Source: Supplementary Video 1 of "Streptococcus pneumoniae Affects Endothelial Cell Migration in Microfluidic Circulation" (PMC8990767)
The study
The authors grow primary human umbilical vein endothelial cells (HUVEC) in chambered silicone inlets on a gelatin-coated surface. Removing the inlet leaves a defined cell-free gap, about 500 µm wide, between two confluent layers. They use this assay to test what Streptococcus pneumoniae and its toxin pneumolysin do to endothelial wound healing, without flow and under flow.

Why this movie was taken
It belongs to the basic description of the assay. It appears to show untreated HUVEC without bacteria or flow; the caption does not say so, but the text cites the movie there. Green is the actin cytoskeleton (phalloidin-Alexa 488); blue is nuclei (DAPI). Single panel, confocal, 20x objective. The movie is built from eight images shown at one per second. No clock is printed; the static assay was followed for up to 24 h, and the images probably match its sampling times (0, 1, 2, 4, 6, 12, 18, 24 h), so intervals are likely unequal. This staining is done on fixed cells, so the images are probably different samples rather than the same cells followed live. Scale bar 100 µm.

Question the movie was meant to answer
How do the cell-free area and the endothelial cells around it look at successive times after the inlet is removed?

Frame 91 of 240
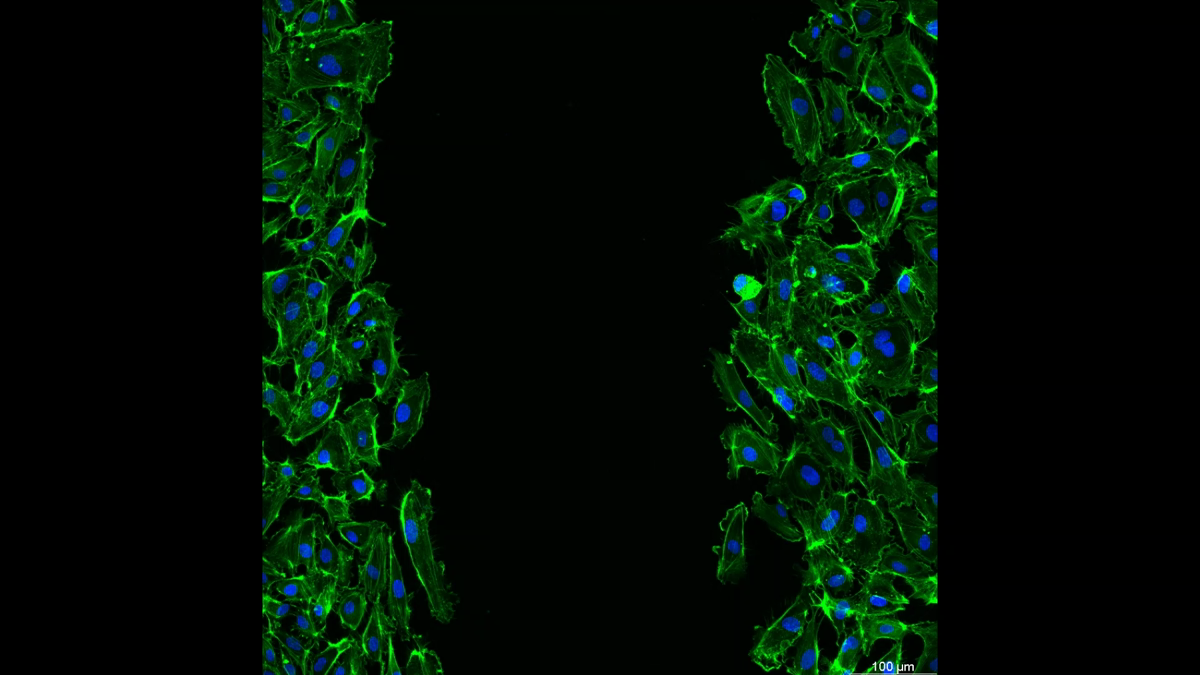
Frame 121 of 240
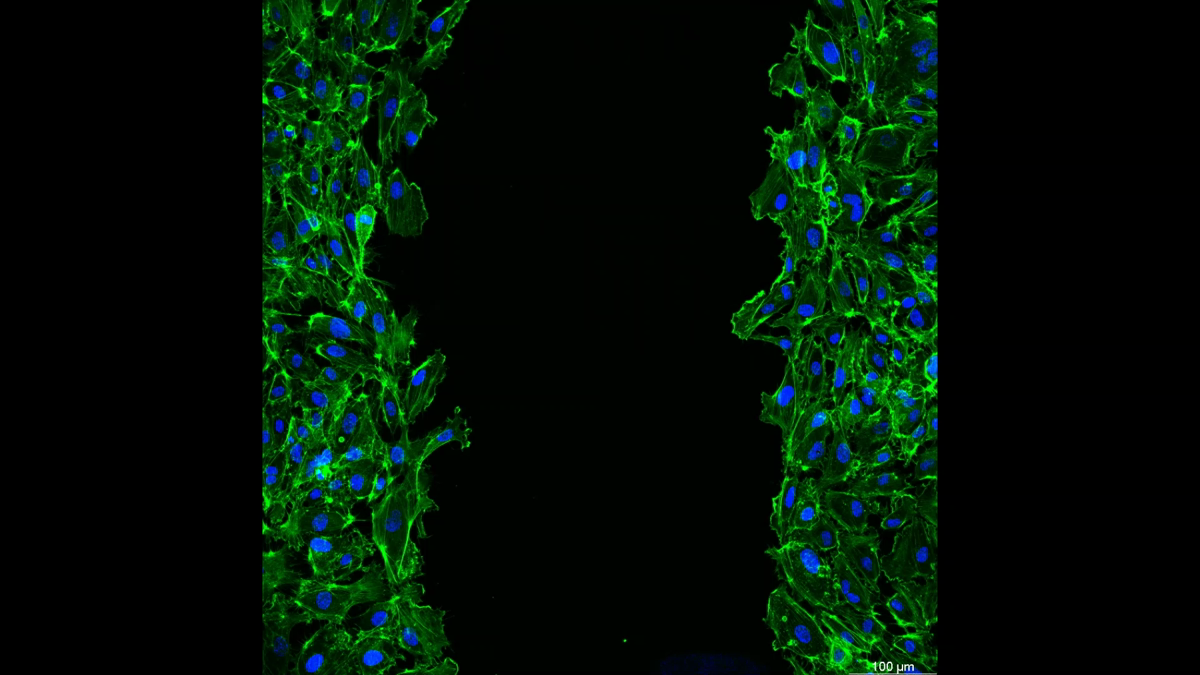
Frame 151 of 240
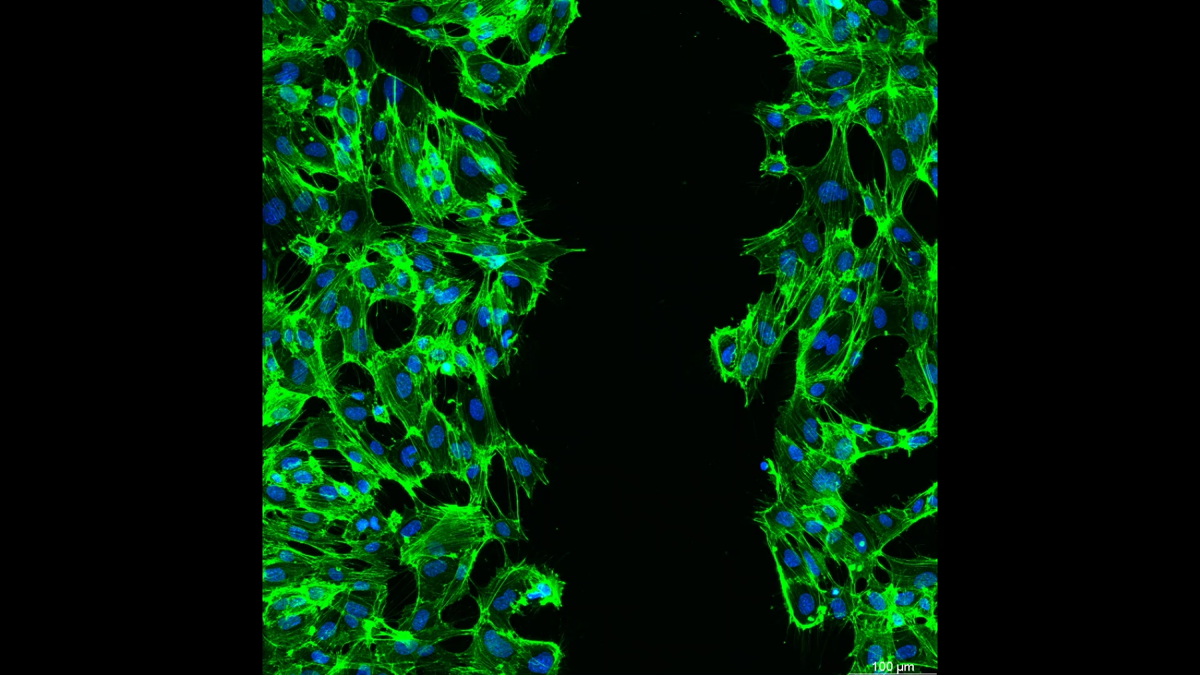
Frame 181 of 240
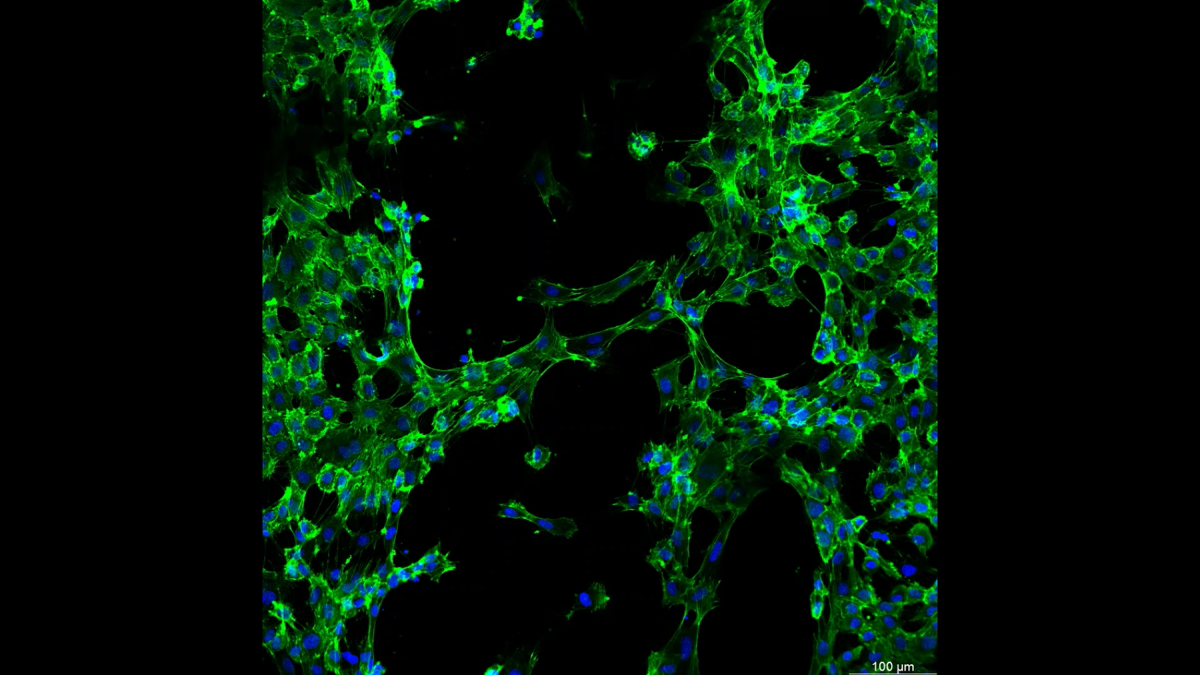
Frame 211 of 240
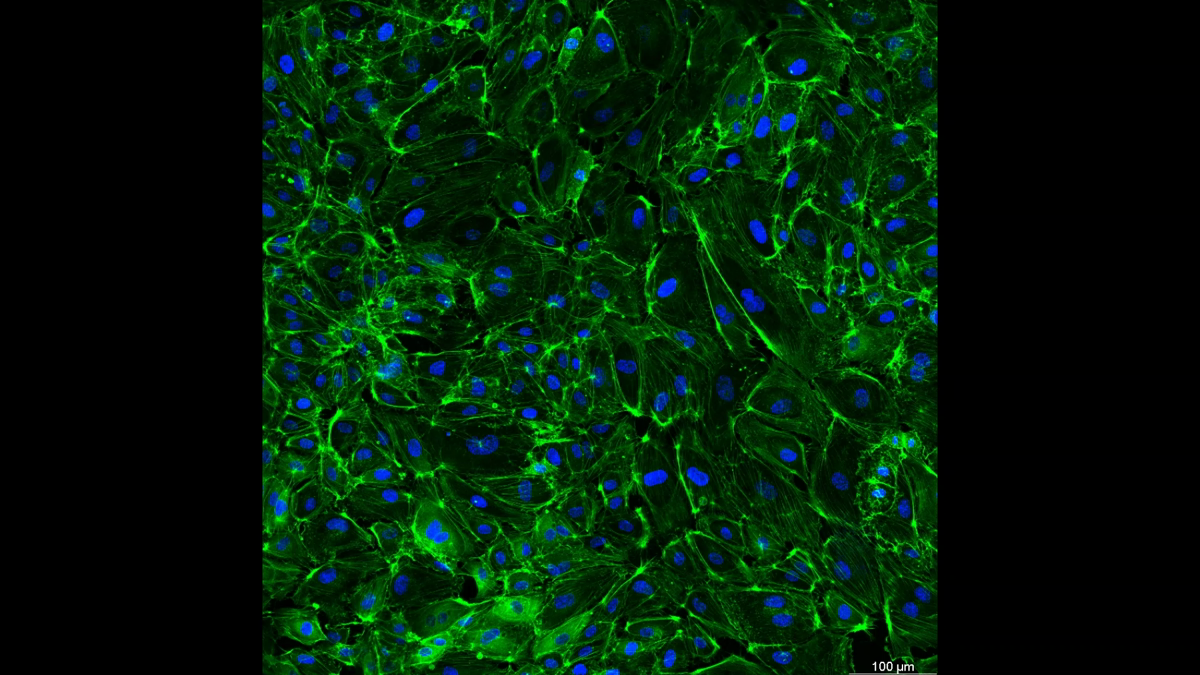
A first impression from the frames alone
Gap first crossed by a tensed multicellular bridge and cord network, not by two meeting fronts. Seen: a tongue from the left sheet narrows to one or two elongated cells that reach the right sheet. Stress fibres run along it, smooth concave actin-lined arcs frame it, and large rounded voids break the right sheet into cords. Established: endothelial cells can form cord networks when cell-cell traction outweighs matrix adhesion, and concave actin-lined edges are compatible with contractile arcs. Inference: this sample may be partly in a network-forming state, with closure starting by bridging and the flanking arcs zipping closed. A locally detached or shrunken monolayer could leave the same shape.

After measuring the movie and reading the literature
Single cell bridge in one unusual fixed sample
One of eight still pictures of separate fixed samples shows a thin bridge of blood-vessel lining cells across an otherwise open gap, but that sample does not fit the paper's own closure curve or look like its neighbours, so it cannot show how the gap normally closes.

The tests that would decide this finding, live imaging, laser cuts and replicates, cannot be run on the material. What exists is one bridging site in one field, in one of eight stills, each from a separately fixed sample.

The structure is real. A tongue of endothelial cells leaves the left sheet, thins to a few elongated cells and joins the right sheet, framed by smooth actin-lined arcs. The link holds at four thresholds and is about 9 um wide at its thinnest. Holes interrupt both flanks, and six isolated cells or clumps lie in the field, against none or one in the other stills.

It does not show that closure starts by bridging. Still 6 matches by eye the published untreated 6 h panel and still 8 the 24 h panel, so still 7 should fall between. The authors report about 74% closure at 12 h and 90% at 18 h. Still 7 is 53% closed, equal to still 6, and away from the bridge its gap is wider (median 319 versus 268 um). Published bright-field images at 12 and 18 h show two fronts and then small residual holes, without cords. Nor are the arcs a mark of this still: still 6, without a bridge, has slightly more (0.58 versus 0.53 of edge), and holes also occur in stills 1 and 6.

Why the sample is unusual is less certain. Contraction or partial detachment would explain holes, stranded cells and thin straight filaments. Two retests weakened it: nuclei are the smallest of all stills, but equally small in bridge and sheets (115 versus 103 um2, n=14 and 177, p=0.09), and the cells are as sharply focused as elsewhere, giving no general sign of lift-off. Uniformly small nuclei also suit a different donor or density, or a wrong scale, although the scale bar is identical. A bacteria-treated sample would look similar; no red signal was found, a weak test.

Endothelial bridging of lacunae is modelled and described in bovine cultures, with the remark that HUVEC did not show it; keratinocyte bridges and tearing contractile sheets are also known. The source paper does not describe this bridge. I rate active bridging as a minor possibility and the finding as a feature of one atypical sample.

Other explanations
1) Different donor, density or experiment, or a still out of order: about 25%. For: nuclei small throughout the field, in sheet and bridge alike; cell density about twice that of still 6; closure mismatch. Against: no record of which experiment supplied it. 2) Active bridging in a network-forming state with arcs zipping shut (first reader): about 15%. For: elongated cells with aligned fibres, smooth arcs, some isolated cells with spread edges; the authors cite that endothelial cells can migrate singly, as chains or in sheets. Against: 1 bridge in 1 field; published bright-field shows two fronts at 12 h and small residual holes at 18 h, no cords. 3) Wrong physical scale (larger field): about 12%. For: nuclei small everywhere; nuclear and cell-area ratios to still 6 both give about 0.69 linear scale. Against: identical scale bar, fixed zoom in Methods, stills 3 and 5 also have small nuclei. 4) Mislabelled bacteria-treated sample: about 8%. For: lacy sheets and stranded cells in Fig. 1C +WT 6 h and Fig. 5B +WT 24 h. Against: no red-dominant pixels, a weak test without a positive control.

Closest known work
Nearest opened: PMC4133044 (passages), a model of endothelial networks whose cells bridge lacunae along stretch lines, as in bovine cultures on compliant matrices; it states such dynamic restructuring was not seen in HUVEC. Same: cords, lacunae, bridging. Different: compliant matrix, no wound gap; here thin gelatin on glass, one fixed image. What is left as new: only the unproven possibility that HUVEC bridge a barrier-removal gap this way. PMC4309897 (passages): contractile closure over non-adherent gaps, citing keratinocyte epithelial bridges (Vedula et al. 2014, not opened); same arcs and bridges, different cell type and patterned non-adhesive areas. PMC10008632 (passages): contractile smooth-muscle sheets open holes, retract and tear off; different cells, multilayered, live. PMC8064576 (opened, only abstract returned): lung endothelial closure after scratch or barrier removal; no bridges mentioned there. PMC9696239 (search abstract only): HUVEC networks on hyaluronic acid/gelatin hydrogel.

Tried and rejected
Bridge as thresholding artefact: rejected. Arcs as a signature of still 7: rejected, still 6 scores higher. Holes as special to still 7: rejected, stills 1 and 6 have them. Small nuclei as proof of contraction: rejected on retest, bridge and sheet nuclei alike. Lift-off by defocus: the first sharpness map was dominated by edges; within cells, still 7 is as sharp as the others, so the faint patch at upper left is not supported as a general effect. Tile mosaic: faint rectangles look like compression blocks. Spectrum as zoom test: uninformative. First nuclear segmentation replaced by local half-maximum. Pixel registration to Fig. 1C: figures not in the sandbox, so matches are by eye. Searches for endothelial bridges in barrier-removal assays: no direct match.

